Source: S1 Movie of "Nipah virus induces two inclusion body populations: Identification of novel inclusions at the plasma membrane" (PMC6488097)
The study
Inclusion bodies are accumulations of viral proteins that form in infected cells. The authors study how Nipah virus inclusion bodies form, where they lie and what they contain, using infectious virus and cells transfected with plasmids for single viral proteins.

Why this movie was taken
It follows inclusion bodies over time in a living Vero76 cell that also makes the viral matrix protein M. There is no virus infection: the cell was transfected with plasmids for nucleoprotein N, phosphoprotein P tagged with eGFP, mCherry-tagged M and untagged M (tagged to untagged M 1:5). Green is P-eGFP, used to mark inclusion bodies; red is mCherry-M; overlap looks yellow to orange. It is a single merged panel, with no separate nuclear or membrane marker. Filming on a Nikon TE2000 with a 63x oil objective began 14 h after transfection, one picture every 50 s. The printed clock (h:min:s) runs from 0:00:06 to 1:32:33. Scale bar 10 µm.

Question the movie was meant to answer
Where and when do inclusion bodies appear in a cell making M, how do they behave over time, and how does the M signal relate to them?

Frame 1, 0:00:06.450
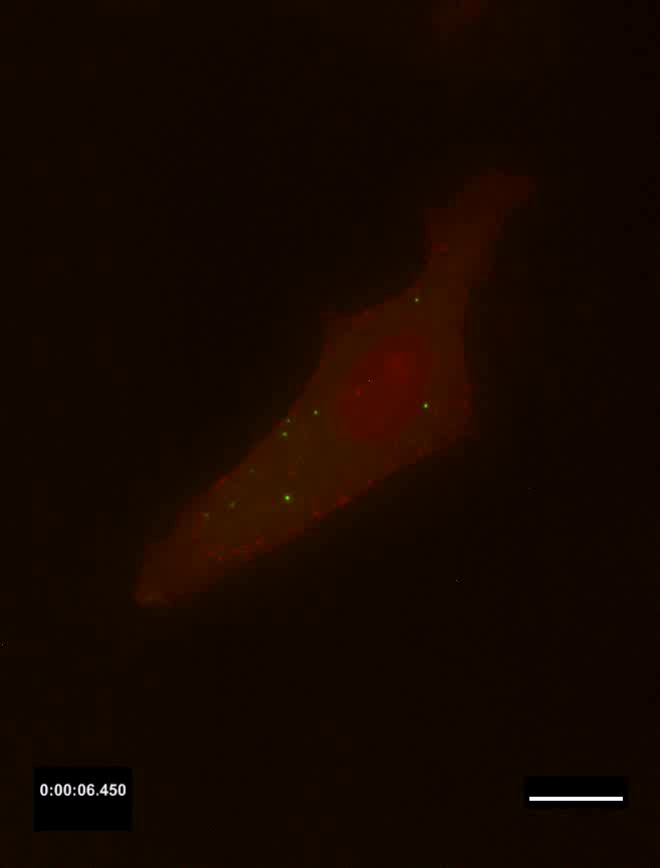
This Vero76 cell is building part of the Nipah virus machinery without any virus. In infection, N coats the viral RNA and P links N to the polymerase. N and P together are also known to condense into inclusion bodies. M is the organiser of assembly: other work shows that it passes through the nucleus, then gathers under the plasma membrane, where it drives budding and is thought to bring in nucleocapsids. With no viral genome or polymerase supplied, the movie tests what N, P and M do by themselves: where inclusions arise, whether they grow, move or fuse, and whether M joins them.

At 14 h after transfection, the cell is at an early stage. Most P-eGFP is still dispersed through the cytoplasm and largely kept out of the nucleus, but about eight or nine small inclusions, under a micrometre across, have already formed. They are scattered, some near the cell edge and one beside the nucleus, rather than gathered at one site. M is enriched in the nucleus, with brighter patches that are probably nucleoli, and fine M puncta already line the cell margin, consistent with some M having reached the membrane. The inclusions show mainly P signal, with no clear M enrichment yet.

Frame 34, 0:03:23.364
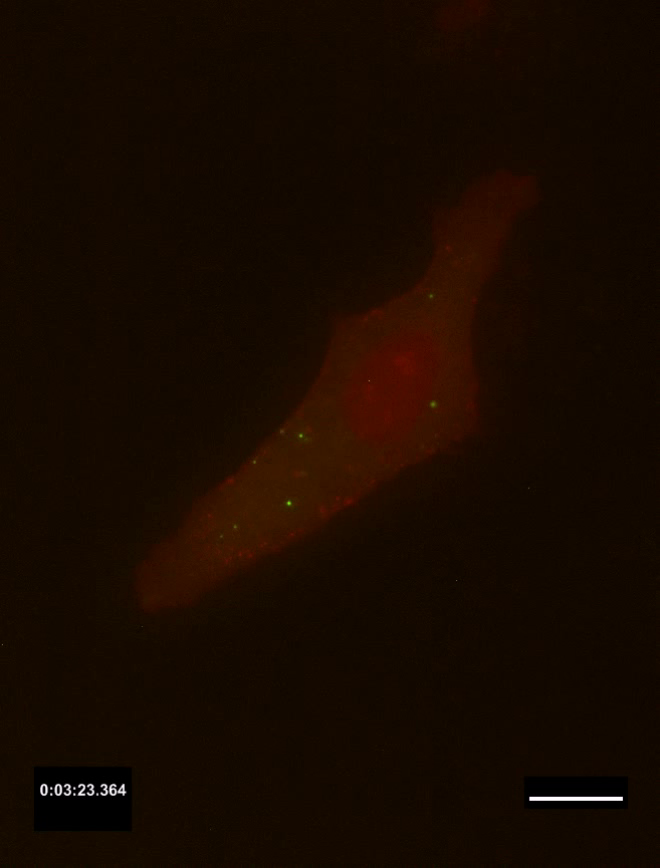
The inclusions are mobile and are beginning to meet. Between the nucleus and the nearby cell edge, two inclusions that started about 4 µm apart closed to roughly 2 µm in the first 50 s and about 1 µm by 2:33. They now appear as one brighter P-eGFP spot with a faint companion at its side. This looks like docking or early fusion, although two unresolved bodies, or one slightly out of focus, would look similar. Two smaller inclusions farther along the tapering end of the cell also drew closer but remain separate.

The largest inclusion and the one beside the nucleus hardly moved within the cell, so motion differs between inclusions. Steps of a micrometre or two per 50 s could come from diffusion or intermittent cytoskeletal transport; this sampling cannot tell which.

M has not visibly joined them. It stays nuclear and in puncta along the margin, so P-marked inclusions can move and approach one another without obvious M enrichment.

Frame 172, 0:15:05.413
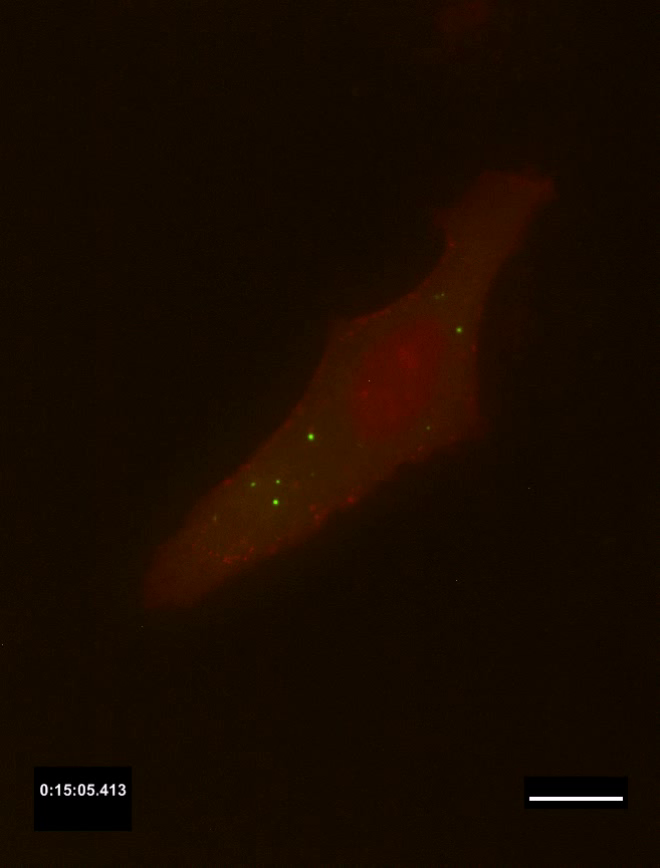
The inclusions are still roaming the cytoplasm, and a few are becoming larger and brighter while most P-eGFP stays dispersed. The one beside the nucleus, nearly still earlier, travelled about 8 µm along the nuclear flank toward the narrow end, mostly between 6:43 and 12:34, then paused. It dimmed on the way and brightened again, more likely a change of focus than loss of P. This run-and-pause course suggests cytoskeletal transport, though drift or diffusion in crowded cytoplasm is not excluded.

The docked pair is now a single, brighter inclusion with no visible companion. That strengthens the case for fusion, as expected of liquid-like condensates, although recruitment of soluble P could add to its growth. Three inclusions now lie within about 3 µm of each other near the largest one, still separate, so proximity alone does not make them merge at once.

M remains in the nucleus and along the margin, with no clear enrichment in inclusions.

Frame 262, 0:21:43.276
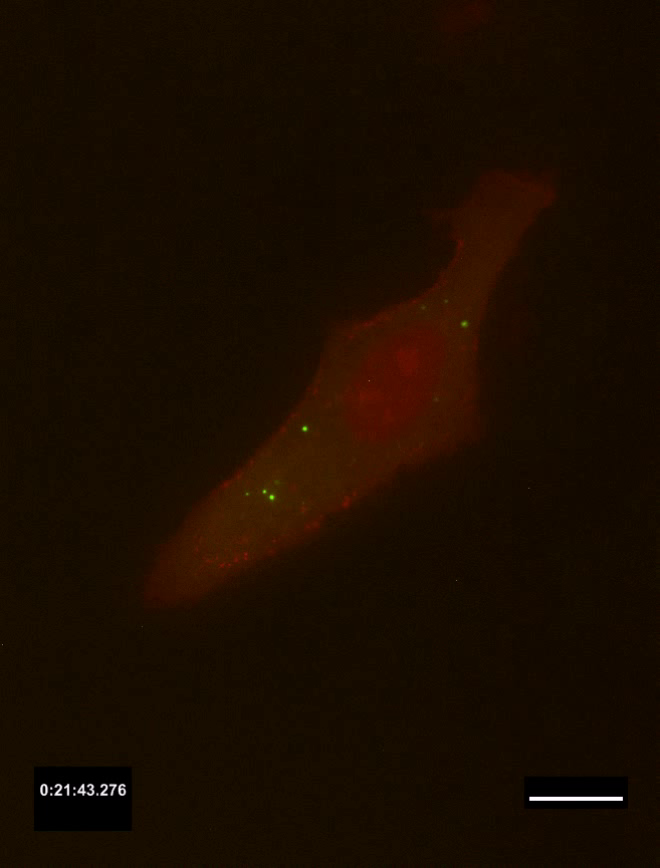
The inclusions are converging without coalescing, which suggests that meeting and merging are separate steps. In the tapering half of the cell, the largest inclusion and a smaller neighbour closed from about 3 µm to 1 µm, with the last step within 50 s, yet two P-eGFP spots remain distinct. A faint inclusion came about 4 µm from the tapering tip to join the group. A third neighbour withdrew to about 5 µm before apparently returning, dimmer and perhaps out of focus. Such reversals argue against one steady flow; random motion or intermittent transport fits better.

Near the narrow neck, two faint inclusions under 1 µm apart moved to about 2.5 µm, mostly between 18:24 and 20:03. Proximity is therefore reversible; they may have lain at different depths and never touched.

M still shows no clear enrichment in inclusions. Its puncta follow the neck's concave edge as it retracts about a micrometre, as expected for membrane-associated M. Its nuclear patches look sharper, possibly through focus.

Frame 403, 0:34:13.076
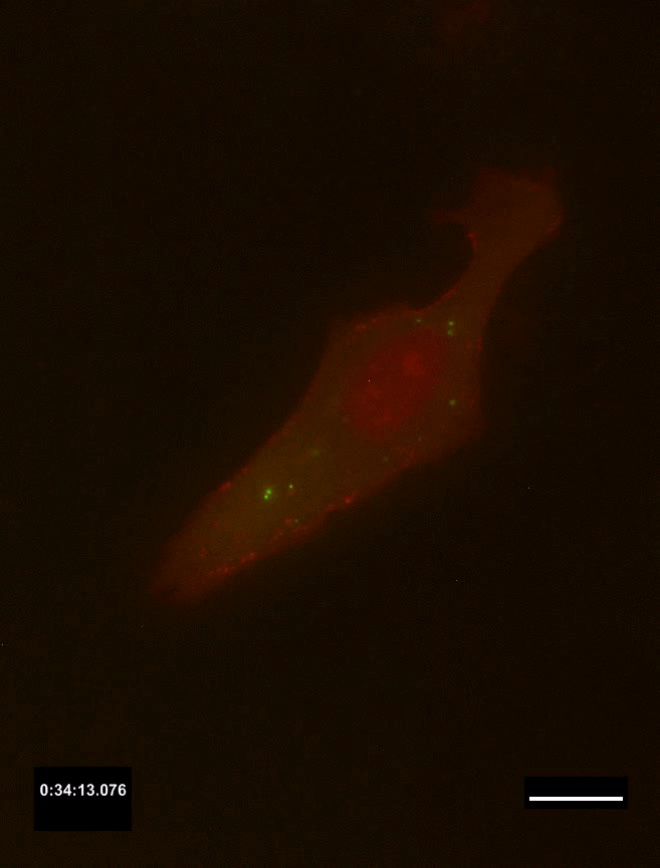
The inclusions keep pairing and parting, so contact in this cell is mostly transient. The largest inclusion and the neighbour that had come within 1 µm separated to nearly 2 µm in the next 50 s and to nearly 3 µm by 24:12, each keeping about its own brightness, so they had met without fusing. After 30:03, the inclusion on the largest one's tip-ward side closed in from 3–4 µm to well under 1 µm, yet two P-eGFP spots remain. In the neck, the bright inclusion moved about 2–3 µm along the margin, reversed, and now sits about 1 µm from a fainter one. These reversals again fit random motion or intermittent transport.

The inclusion formed by the earlier apparent fusion moved inward and became a faint blur within about 100 s, by 26:43. It probably changed depth, although partial disassembly is possible.

M is still not enriched in the inclusions. Its puncta stand out more clearly along the margin and follow the concave neck edge as it retracts by another 1–2 µm, consistent with M at the membrane.

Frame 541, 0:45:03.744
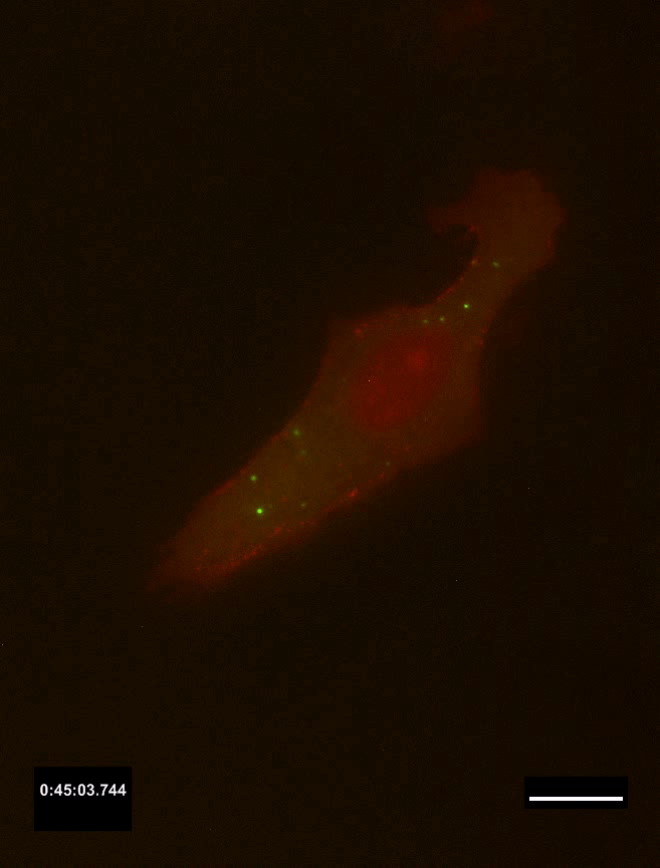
The inclusions are spreading out again, and at least one has probably been carried along the cell's long axis. An inclusion beside the nucleus appears to pass the neck group and enter the neck, covering roughly 9 µm between 40:04 and 43:25, then about 2 µm more. A run this long in one direction favours cytoskeletal transport over diffusion. However, similar spots pass close together, so two inclusions may have swapped identities.

In the tapering half, the pair under 1 µm apart at 34:13 split. A third inclusion joined them briefly near 40:04, then left, and the two brightest now lie about 3.5 µm apart. Those contacts were therefore docking or close passage, not fusion. The neck pair also parted within 100 s.

M remains nuclear and marginal. One punctum on the neck's concave edge now seems to carry both M and P signal, possibly an inclusion meeting membrane-associated M, but chance overlap is equally plausible.

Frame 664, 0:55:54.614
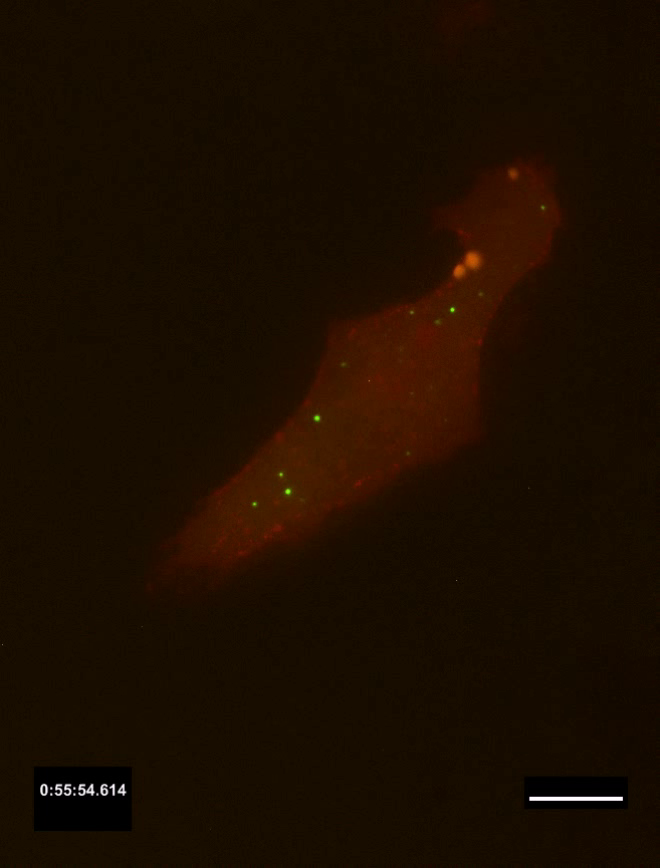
The cell is building a second kind of inclusion, at its margin and containing both M and P. The double-positive punctum on the neck's concave edge was its start. A second appeared beside it by 45:54, and both grew in place into rounded bodies about 2 and 1.5 µm across; a third emerged at the far end from about 50 min. The bodies are about four times as bright in M as the nearby cytoplasm and hold more P relative to M, so a bleb filled with ordinary cytoplasm is unlikely. Small P inclusions stayed mobile without visible M enrichment. The bright neck inclusion came within about 2 µm of the bodies, then moved away, so growth probably draws on dispersed protein or unresolved small assemblies. In other work, N, P and M together are needed for such low-fluidity bodies at the cell periphery [PMC12711151].

The nucleus apparently lost its barrier between 49:14 and 50:04. P, until then sharply excluded, reached about cytoplasmic level in one 50 s step, while nuclear M began to fall; only the presumed nucleolus stayed P-poor and M-rich for some minutes. The cell edge kept its sharpness, which argues against a focus shift, and M export alone would not let P in. Envelope rupture or breakdown would explain both, though the cell has not rounded as in mitosis. M released this way could feed later growth, but the first bodies had begun about 5 min before.

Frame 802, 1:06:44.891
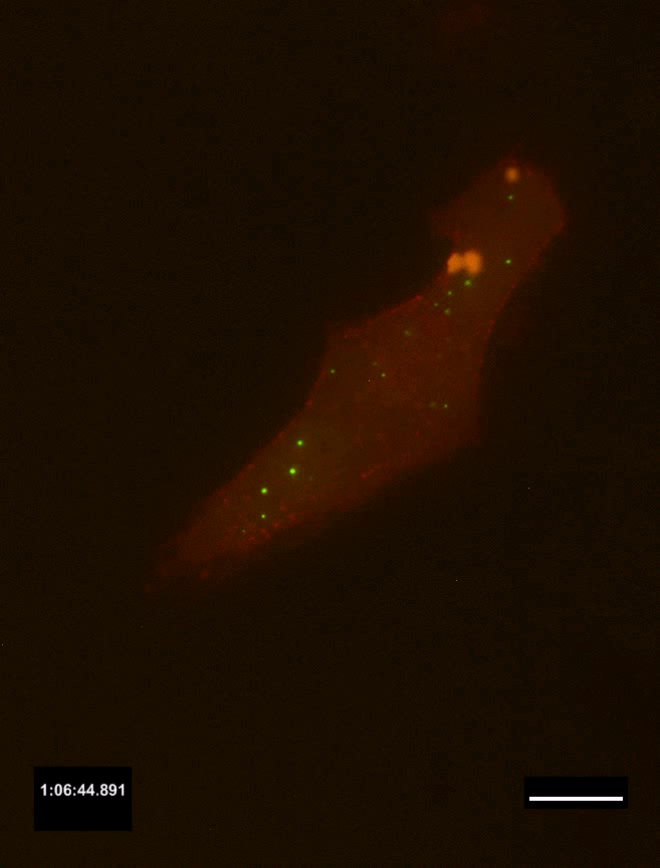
The membrane-associated bodies keep growing where they formed, and their P-to-M ratio is steady, so M and P are probably being added together. The two at the neck's concave edge widened into contact, mostly gradually, and now make a lobed mass about 3.5 µm across. It has not rounded into one body, which fits slow, gel-like coalescence or a barrier between them. The far-end body also grew, to about 1.5 µm. Dispersed P in the tapering half has fallen by about 40% since 45 min, while dispersed M there has changed little, so the growing bodies may be drawing down free P; P entering the nucleus is another drain.

Small P inclusions show no clear M and still meet and part, and more of them are visible, about 17–20 against 11 at 55 min. One tapering-end pair closed to about 1 µm near 1:01:43, then separated to nearly 4 µm. The bright neck inclusion came within about 1 µm of the mass and dimmed after 1:04, but remains distinct, so growth again occurs without visible inclusion fusion.

The nuclear barrier has not recovered: P remains at about cytoplasmic level there and M only slightly above it, and the nucleolar M patch has faded. Faint P spots now lie across the nuclear area, within it or above or below; P may be condensing there, but depth is not resolved.

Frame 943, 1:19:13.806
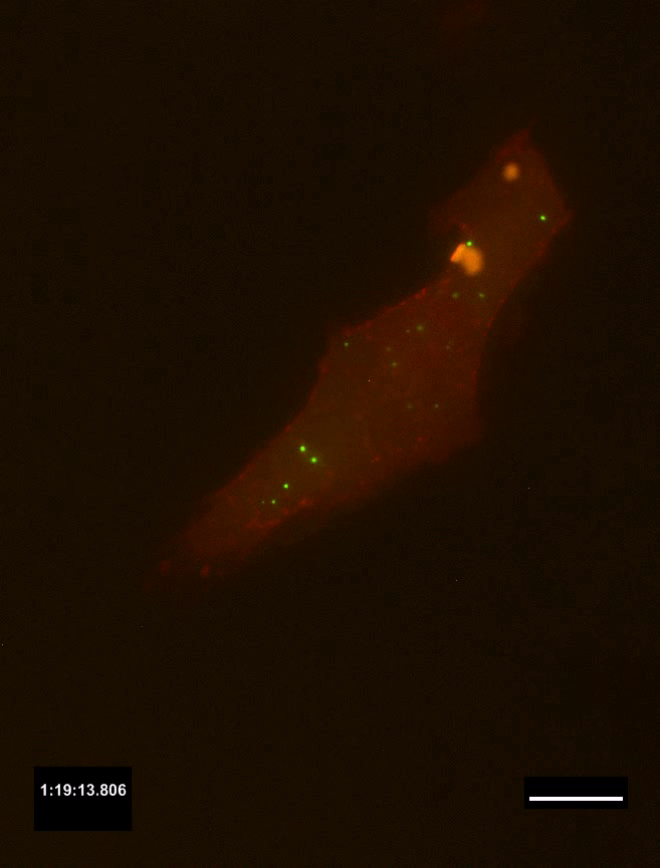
A small P inclusion met the M-containing mass at the neck without visibly merging, which suggests that the two kinds of inclusion do not readily mix. The inclusion reached the mass's nucleus-facing side by about 1:09, overlapped it from about 1:10 to 1:16:44, and now appears as a bright P spot at the opposite edge, still without clear M. A single spot can be followed across the mass in steps of about a micrometre or less, so it is probably one inclusion that crossed above or below, or clung to the surface.

The mass itself is remodelling more than growing: its total M and P rise slowly and level off after about 1:13. Its marginal lobe narrowed into a bar along the membrane, while the bridge to the inner lobe broadened on the far-end side. This fits slow, incomplete coalescence of deformable bodies, perhaps tethered to the membrane, and weakens the idea of a complete barrier between them. Pulling by the neck margin could look similar. The far-end body enlarged slightly, while the cell edge nearby extended into a point by 2–3 µm.

In the tapering end, the two brightest P inclusions closed to under 2 µm but remain separate. Nuclear M has not recovered.

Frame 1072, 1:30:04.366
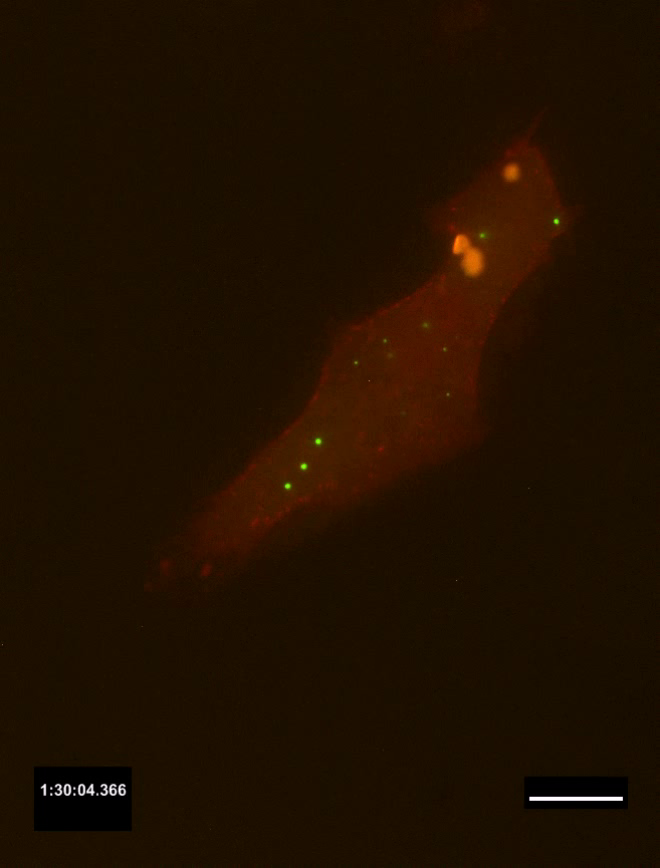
The M-and-P mass at the neck is becoming two-lobed again. Mostly after 1:24, its marginal bar became a plumper lobe about 2 µm across, the bridge to the inner lobe narrowed, and the mass lengthened from about 3.3 to 4.5 µm. Its earlier broadening was therefore reversible, and may have been deformation or a change in viewing angle. Gel-like bodies in contact would fit.

The P inclusion on the mass's edge stayed there until about 1:26, then withdrew more than 1 µm, still without clear M. Some 17 min of apparent contact did not mix the two kinds of inclusion.

P inclusions may still fuse with one another. One apparently travelled about 8 µm through the neck by 1:22:34 and lay about 3 µm from the bright far-end inclusion at 1:23:24; by 1:24:14 a single brighter spot remained, and it stayed bright. Near the tapering end, an inclusion also brightened lastingly as its small neighbours disappeared. The lasting brightness favours fusion, though a change in depth is not excluded. The two brightest there closed to about 1 µm, then parted to about 3 µm.

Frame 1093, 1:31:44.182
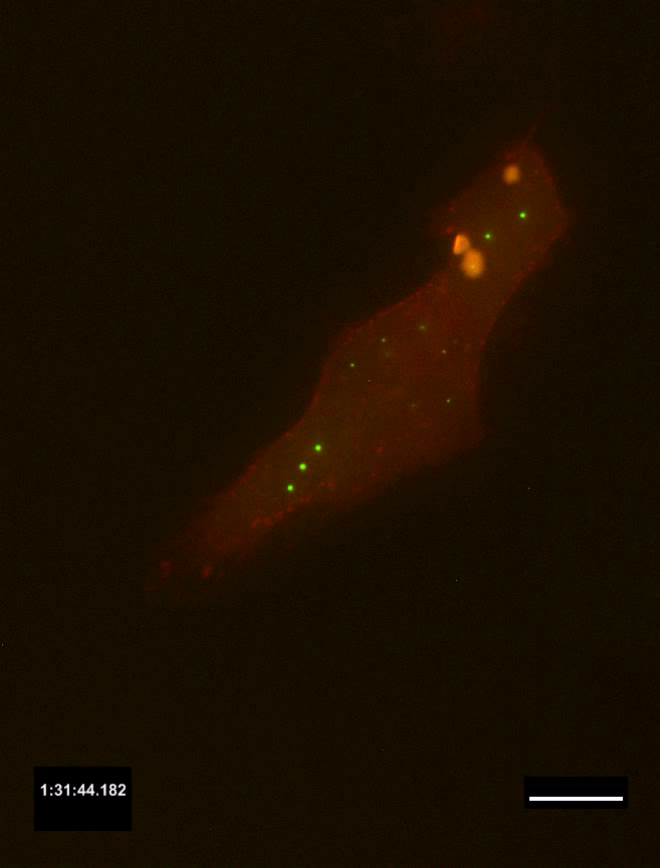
Small P inclusions stay mobile and separate while the M-containing bodies hold their places at the margin. The bright far-end P inclusion, which had been next to the membrane without visibly gaining M, first moved about 1 µm. It then moved roughly 3 µm inward within 50 s, so that over the two steps its distance to the P inclusion near the neck mass fell from about 8 to 7 and then 4 µm. Such a stop-and-go step again fits intermittent transport, though one fast step does not exclude diffusion. Being near the membrane is therefore not enough, at least over minutes, to turn a P inclusion into an M-and-P body.

A small P-rich spot now appears over the inner lobe of the mass. It may be an inclusion crossing above or below, one docking, or P concentrating inside; a single frame cannot tell.

The mass keeps two lobes with a narrow junction, and the far-end body has barely changed. Nuclear M has not recovered.

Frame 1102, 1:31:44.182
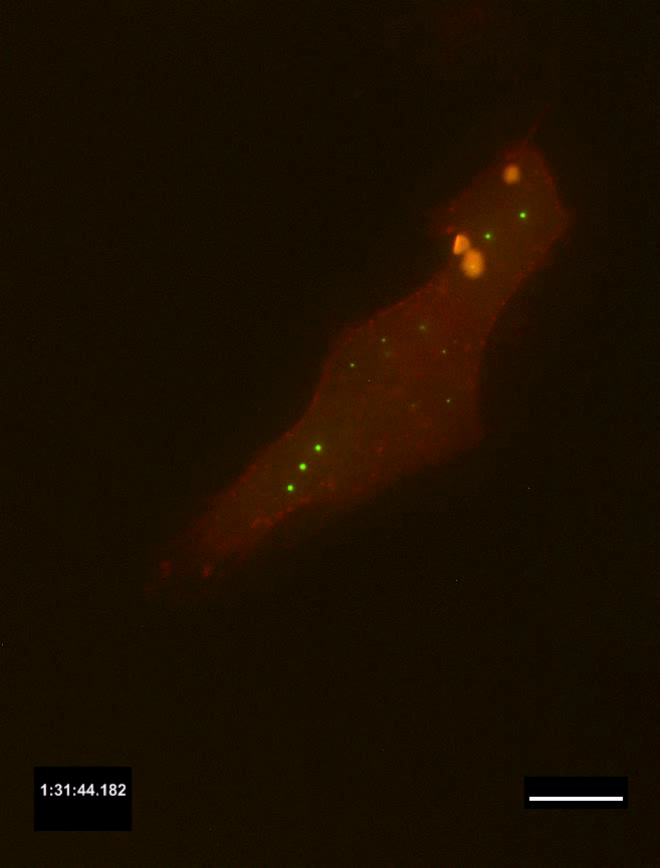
No biological time has passed: the printed clock still reads 1:31:44, and every inclusion, marginal body and stretch of cell edge holds the same position and brightness. This is the same time point shown again, so the stillness says nothing about whether the P inclusions have stopped moving or the M-and-P bodies have become stable. It also cannot show whether the P-rich spot over the inner lobe of the neck mass is inside the mass or merely above or below it.

The cell's state is therefore as described before. Small, P-marked inclusions without clear M enrichment lie in the cytoplasm, including three bright ones in the tapering half spaced about 2.5 µm apart and unmerged, while the larger bodies containing both M and P sit at or near the margin.

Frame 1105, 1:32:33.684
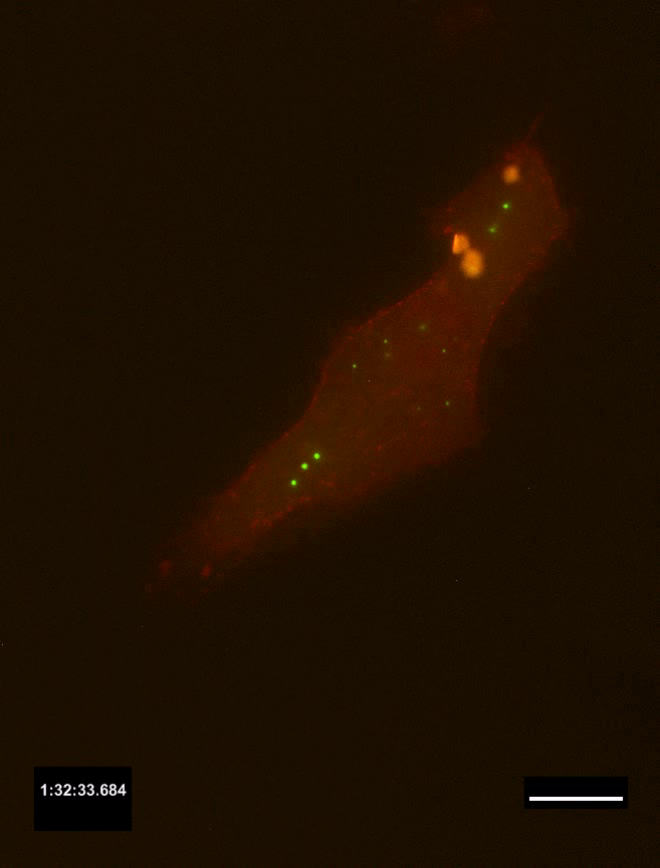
The P inclusions are still rearranging as the movie ends, while the M-and-P bodies stay in place. In this 50 s step the three bright inclusions in the tapering half drew together from about 2.6 µm apart to roughly 2 µm without merging. The far-end inclusion moved about 2 µm, ending about 3 µm from the one beyond the neck mass, which blurred and dimmed, probably by changing depth.

The P-rich spot over the mass's inner lobe is still there, a little weaker and shifted by only about 0.2 µm. Two pictures cannot separate an inclusion lingering above or below the lobe from one docked on it or P concentrating inside.

Over 92 min, small P inclusions, present from the start, moved in stops and starts and rarely fused, with no clear M. M-containing bodies appeared only after about 45 min, at the margin, and grew where they formed. This suggests two separate assembly routes, with M probably helping to build the second at the membrane, in line with other work in which N and P alone make liquid cytosolic inclusions and M is needed for stiffer ones at the periphery [PMC12711151].

